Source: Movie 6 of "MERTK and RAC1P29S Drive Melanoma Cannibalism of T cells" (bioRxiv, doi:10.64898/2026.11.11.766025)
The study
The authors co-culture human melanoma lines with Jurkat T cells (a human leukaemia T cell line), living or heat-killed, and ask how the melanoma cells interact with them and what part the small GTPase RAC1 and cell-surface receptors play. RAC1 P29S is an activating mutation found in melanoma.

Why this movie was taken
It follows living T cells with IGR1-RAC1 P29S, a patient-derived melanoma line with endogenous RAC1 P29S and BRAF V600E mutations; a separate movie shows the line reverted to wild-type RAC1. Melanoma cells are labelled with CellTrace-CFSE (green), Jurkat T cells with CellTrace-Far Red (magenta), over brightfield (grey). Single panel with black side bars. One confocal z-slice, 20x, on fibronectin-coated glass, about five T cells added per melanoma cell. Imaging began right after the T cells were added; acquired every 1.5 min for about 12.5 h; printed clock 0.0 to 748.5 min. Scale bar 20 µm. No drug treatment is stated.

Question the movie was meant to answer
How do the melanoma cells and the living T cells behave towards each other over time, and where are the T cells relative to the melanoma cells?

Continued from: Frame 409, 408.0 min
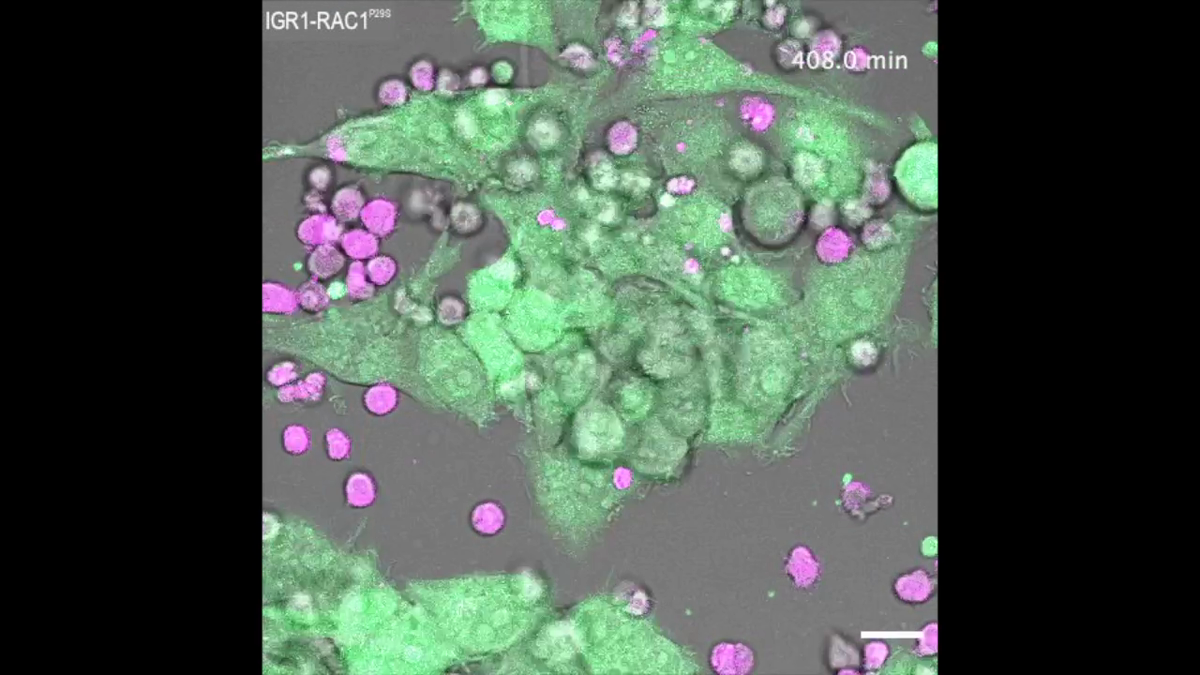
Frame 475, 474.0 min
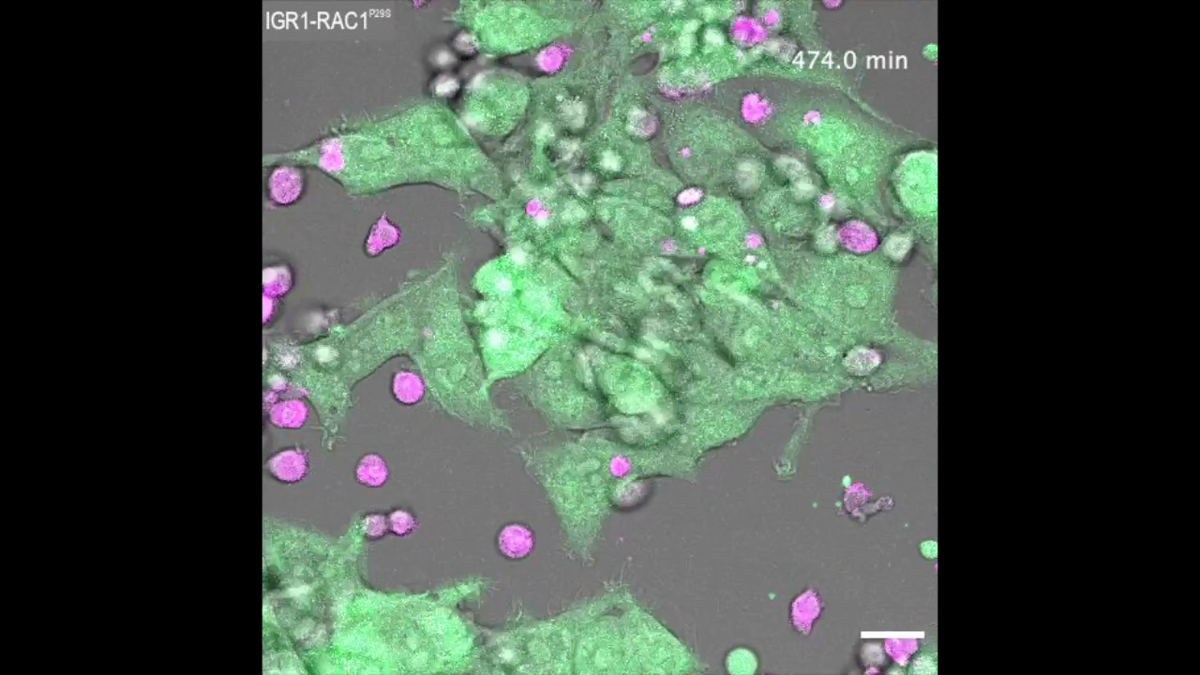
The melanoma cells close a gap over two T cells but do not seem to keep them. The T cells in the gap between the daughter sheet and the CFSE-bright cluster are penned in by about 440 min. By about 450 min the flanking melanoma margins have met, and both T cells are pale bodies within the outline with little Far Red signal. Over the next 20 min these bodies shift from the sheet onto the cluster, which fits T cells displaced over the melanoma surface better than stable uptake.

The large right-hand sphere blebs at about 424 min and flattens; by about 436 min a cleft marks off two adjoining bodies, so it has probably divided, and a Far Red body lies in the smaller, right-hand part. That may be the piece it carried into rounding, which would mean that cargo is passed to one daughter.

A bright T cell against the sheet's lower edge stays outside as that margin bows around it. Small T-cell bodies, the pair and the one on the lower process, persist without obvious loss, so any breakdown is slow. The patch near the tip of the upper-left melanoma cell stays bright. The sheet's long process to the upper cell thins and detaches around 450 min, and the T-cell aggregate disperses, so its contacts were weak. The CFSE-bright cluster re-spreads.

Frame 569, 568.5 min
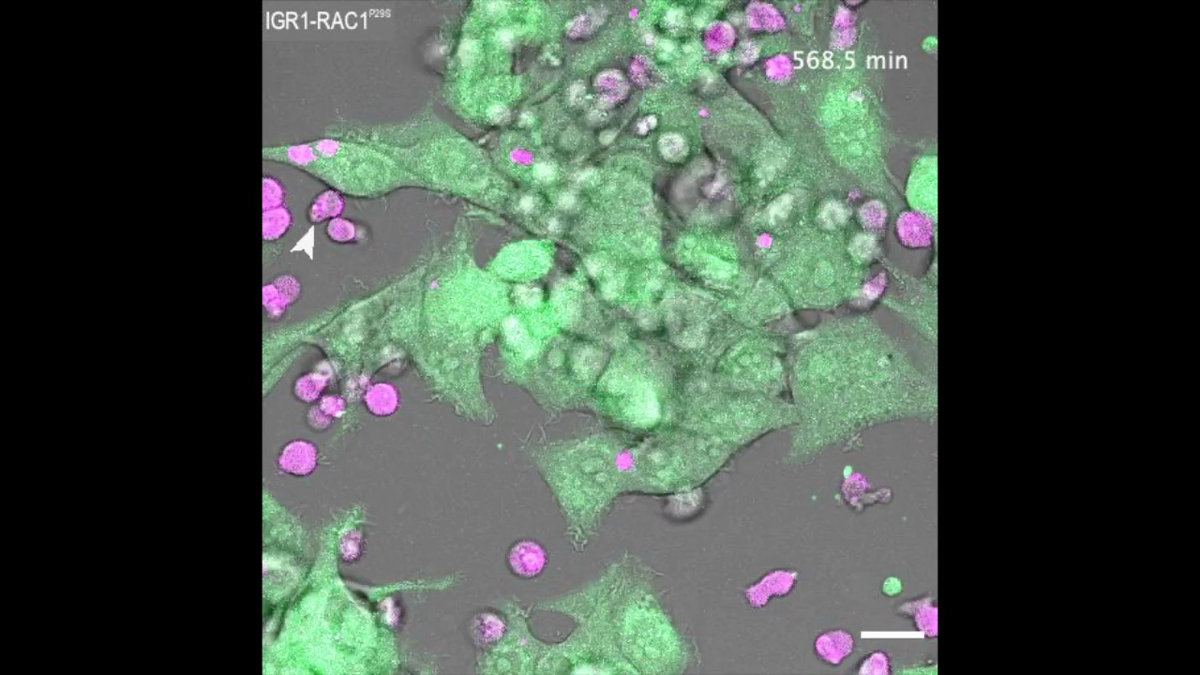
The upper-left melanoma cell now holds the firmest T-cell cargo so far. The angular Far Red-labelled patch near its tip is already two-lobed at 474 min, and the lobes move apart as two bodies by about 506 min, both still bright inside the narrowing process at 568.5 min. The patch grew from a small piece kept at this cell's lower edge since about 287 min, which probably came from the T cell seen within the process from about 150 min; if so, the melanoma cell has held this material for about seven hours. Its persistence alongside CFSE-labelled cytoplasm in the same slice favours uptake, either of two bodies or of one T cell that broke up, though tight surface attachment remains possible. The small body on the lower process also persists, so any degradation is slow.

Contact still need not lead to capture. A T cell that comes into focus at about 516 min touches the daughter sheet's upper edge until about 520 min and then leaves, while a T cell with a long trailing tail moves away to join others. The bright T cell in the sheet's lower concavity stays outside as others gather, some looking granular and possibly dying. The authors' arrowhead marks a T cell still outside, just below the loaded process.

Meanwhile, the CFSE-bright cluster loosens and partly re-spreads, and a central melanoma cell rounds up by about 525 min with a T cell attached, perhaps entering mitosis.

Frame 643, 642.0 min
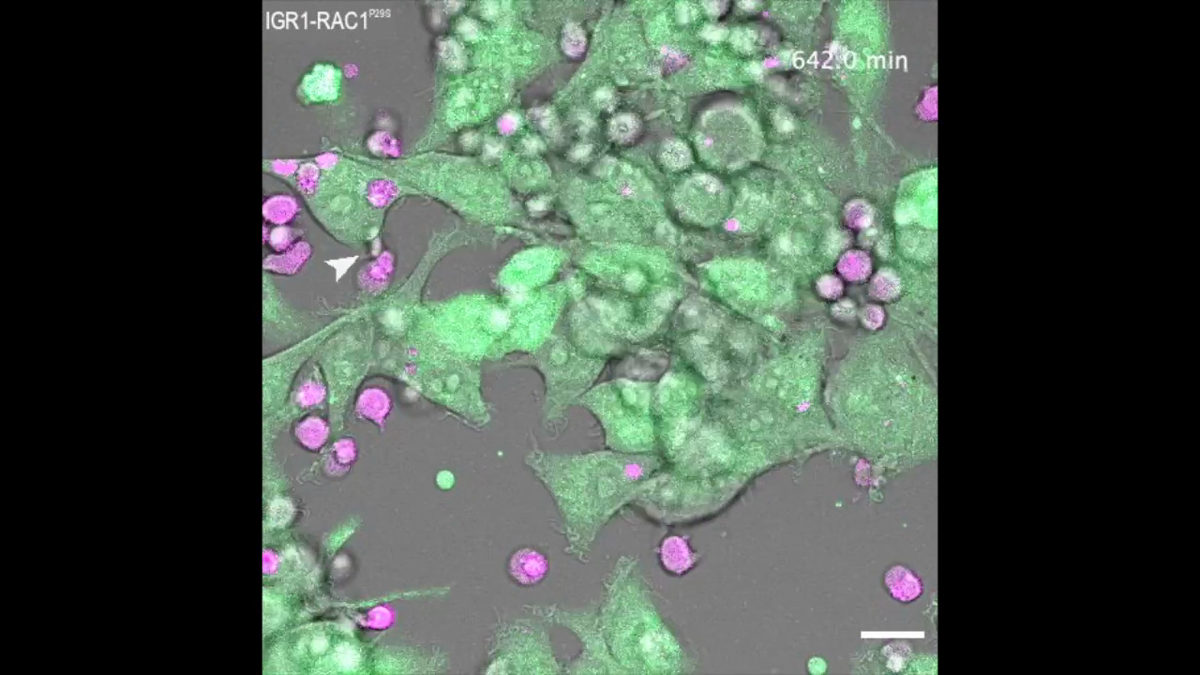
The upper-left melanoma cell engulfs a whole T cell, the clearest entry so far. At about 572 min it extends a CFSE-labelled protrusion roughly 10 µm long onto the arrowed T cell. The protrusion shortens while thin membrane veils play around the stretched T cell, and by about 586 min the T cell lies inside the outline. Capture within about 15 min by a protrusion that reaches out and pulls back makes melanoma actin the likely driver, with RAC1 a plausible regulator. Once inside, the T cell keeps its Far Red signal but turns granular with a pale pocket.

A second T cell, already blebbed beside a swollen, faint sphere and so probably dying, meets the same tip from about 588 min and slides along the margin. It blurs over the edge by 614 min, a pale body lies within the outline at 618 to 626 min, and a granular T cell is in focus there by about 628 min, so this is probably its entry, though it could have climbed over. A third, broken into granules and a swollen sphere, hangs from the tip by a pale stalk at 642 min. The two older bodies stay bright.

Elsewhere, two similar central melanoma cells, each with a Far Red fleck, lie side by side by about 606 min where a cell had rounded, so it has probably divided. A neighbouring cell stays round from about 578 min with a fleck and no visible division. T cells on the right-hand cells look intact.

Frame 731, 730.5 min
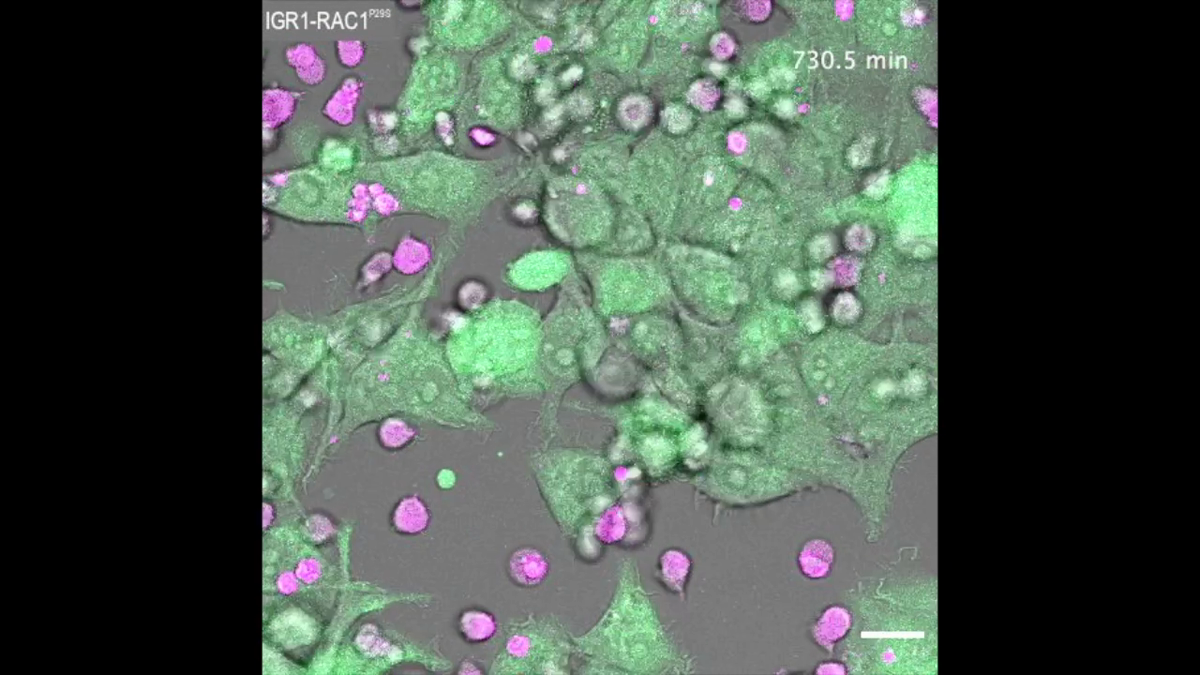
The upper-left melanoma cell eats an already broken T cell piece by piece. The arrowed T cell at its tip was a group of granules with a swollen, faint sphere, the look of late apoptosis, before it went in. One bright fragment lies inside the margin by about 646 min, and the rest follows by about 652 min, beside the granular T cell already there. The tip that held it pulls back to a thin fibre, so melanoma retraction probably helped draw the corpse in.

From about 672 min the two T cells' remains round up into smaller beads, tightly grouped within the CFSE-labelled outline at 730.5 min. Packing of apoptotic fragments into vacuoles and early digestion fits. Because this T cell had broken up outside, its fragmentation is not caused by digestion; why it died, from the melanoma contact or from another cause, the movie cannot say. The Far Red signal remains strong, so breakdown is incomplete. The fate of the older bodies at the other end is hard to read because the melanoma cell shifts out of view.

Many T cells outside stay intact and motile. A lower-central melanoma cell has contracted into a lobed mass by about 703 min, perhaps dying or detaching, with no T-cell cause shown.

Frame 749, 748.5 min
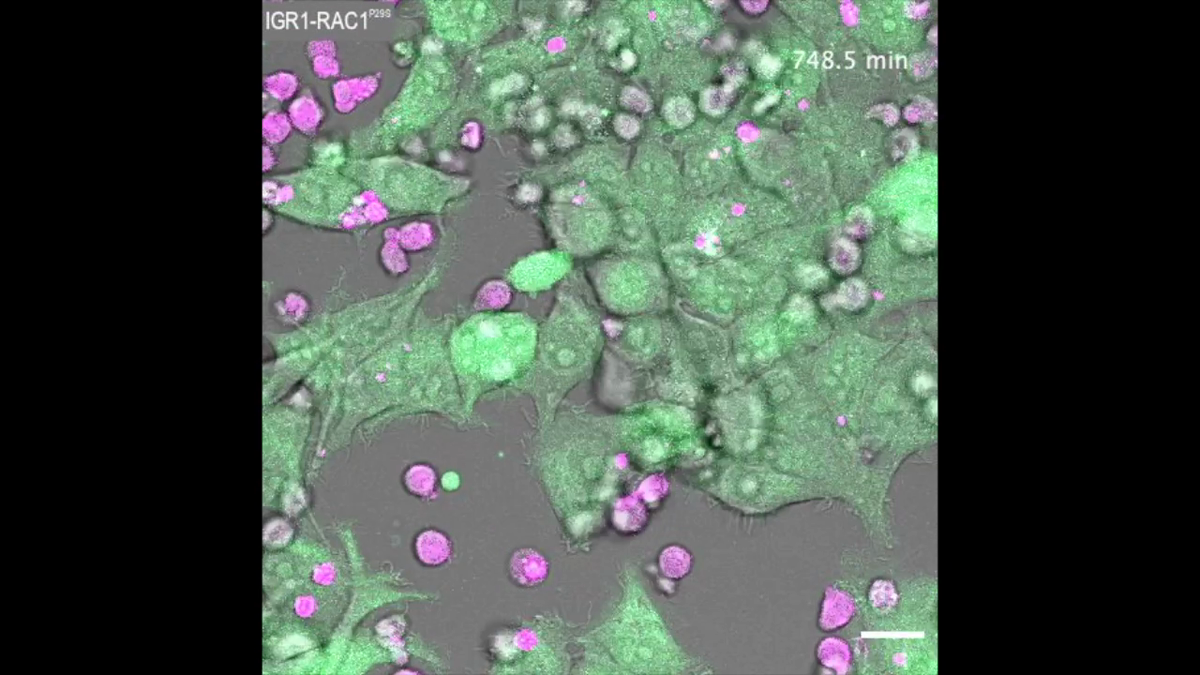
The upper-left melanoma cell keeps its T-cell cargo while the attachments around it give way. The melanoma cell abutting it still reaches the central group by a tapering process at about 746 min, but this has recoiled to a blunt tip by 748.5 min, probably because myosin-driven tension overcame the last adhesions. The fragmented cluster stays tightly grouped within the CFSE-labelled outline and keeps its Far Red signal, as expected for material enclosed in vacuoles or firmly held, with digestion still incomplete. Far Red-labelled and pale bodies also persist at its other end, possibly the older cargo. In the lower-left melanoma cell, two bodies drift apart yet remain within the outline.

Outside, T cells elongate, round up and regroup within minutes, and a few gather just below the loaded cell without entering. The movie therefore ends with both outcomes: some T cells apparently engulfed and breaking up, many others alive outside or loosely attached. One slice cannot prove full enclosure, and without the reverted line, this movie alone cannot assign the behaviour to RAC1 P29S.

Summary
The melanoma cells spread on fibronectin, migrate and repeatedly contact T cells. At 0 min most T cells lie outside or against melanoma edges. The melanoma cells then take in both T-cell pieces and whole T cells. Pieces enter at about 36 min and, as a pair, at about 210 min. A whole T cell is met by a CFSE-labelled protrusion at about 572 min and is inside by about 586 min. A second, probably dying, appears inside by about 628 min, and a third, already broken up, is eaten in parts between about 646 and 652 min. The fragments of the last two round up into a tight cluster, still strongly labelled at 748.5 min. Other contact is reversible: T cells dim, reappear, leave gaps or probably crawl over melanoma cells. Melanoma cells also divide beside T cells (about 264 and 290 min, probably also about 340, 436 and 606 min), so contact does not stop the cycle. RAC1-driven actin assembly could support spreading and capture, but the movie does not show RAC1 activity.

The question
The movie answers this in large part. The melanoma cells touch, hold and apparently engulf some T cells and fragments, while most T cells stay motile or intact outside. T cells occupy three places: open substrate or melanoma margins; probably the melanoma surface, as pale bodies that come and go; and apparently melanoma interiors, where bright bodies and CFSE-labelled cytoplasm share one slice for hours. Far Red bodies ringed by CFSE rise from about 0 or 1 to about 6 per frame by the end, out of about 25. In the companion reverted-line movie they stay below 1 of about 40, although those cells cover less of the field. That supports a part for RAC1 P29S, but is one field per line. A single slice cannot prove full enclosure or always tell living T cells from dying ones. Widespread killing of melanoma cells by T cells is not seen.

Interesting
1. The melanoma cell reached out to the T cell before taking it in (about 572 to 586 min), and CFSE-labelled membrane advanced under the first captured piece (about 30 to 36 min). This points to melanoma-driven uptake more than to T-cell invasion resembling entosis. Confidence in the protrusion is high, in the driver moderate. Inhibit Arp2/3 or myosin in each cell type separately, with z-stacks and membrane reporters. Other melanoma lines can engulf dead cells (PMC10453162).

2. Cargo lasts. The larger piece captured at about 36 min was followed to about 400 min, losing only about a quarter of its labelled area between about 216 and 366 min, and a small body in the lower-central melanoma cell lasted from about 312 to 748.5 min. Digestion may be slow, the dye may resist it, or some bodies may stay attached outside. The last T cell had fragmented before entry, so its break-up is not evidence of digestion. Test with a caspase reporter, a pH-sensitive T-cell dye and LAMP1 labelling.

3. A melanoma cell kept its cargo while rounding up (about 372 to 400 min) and, after a probable division, one part held a Far Red body (about 436 min). Captured material may be inherited unequally. Confidence is low, because the body was out of view in between. Follow membrane-labelled melanoma cells in z-stacks through mitosis, with an impermeant quencher of the T-cell label.

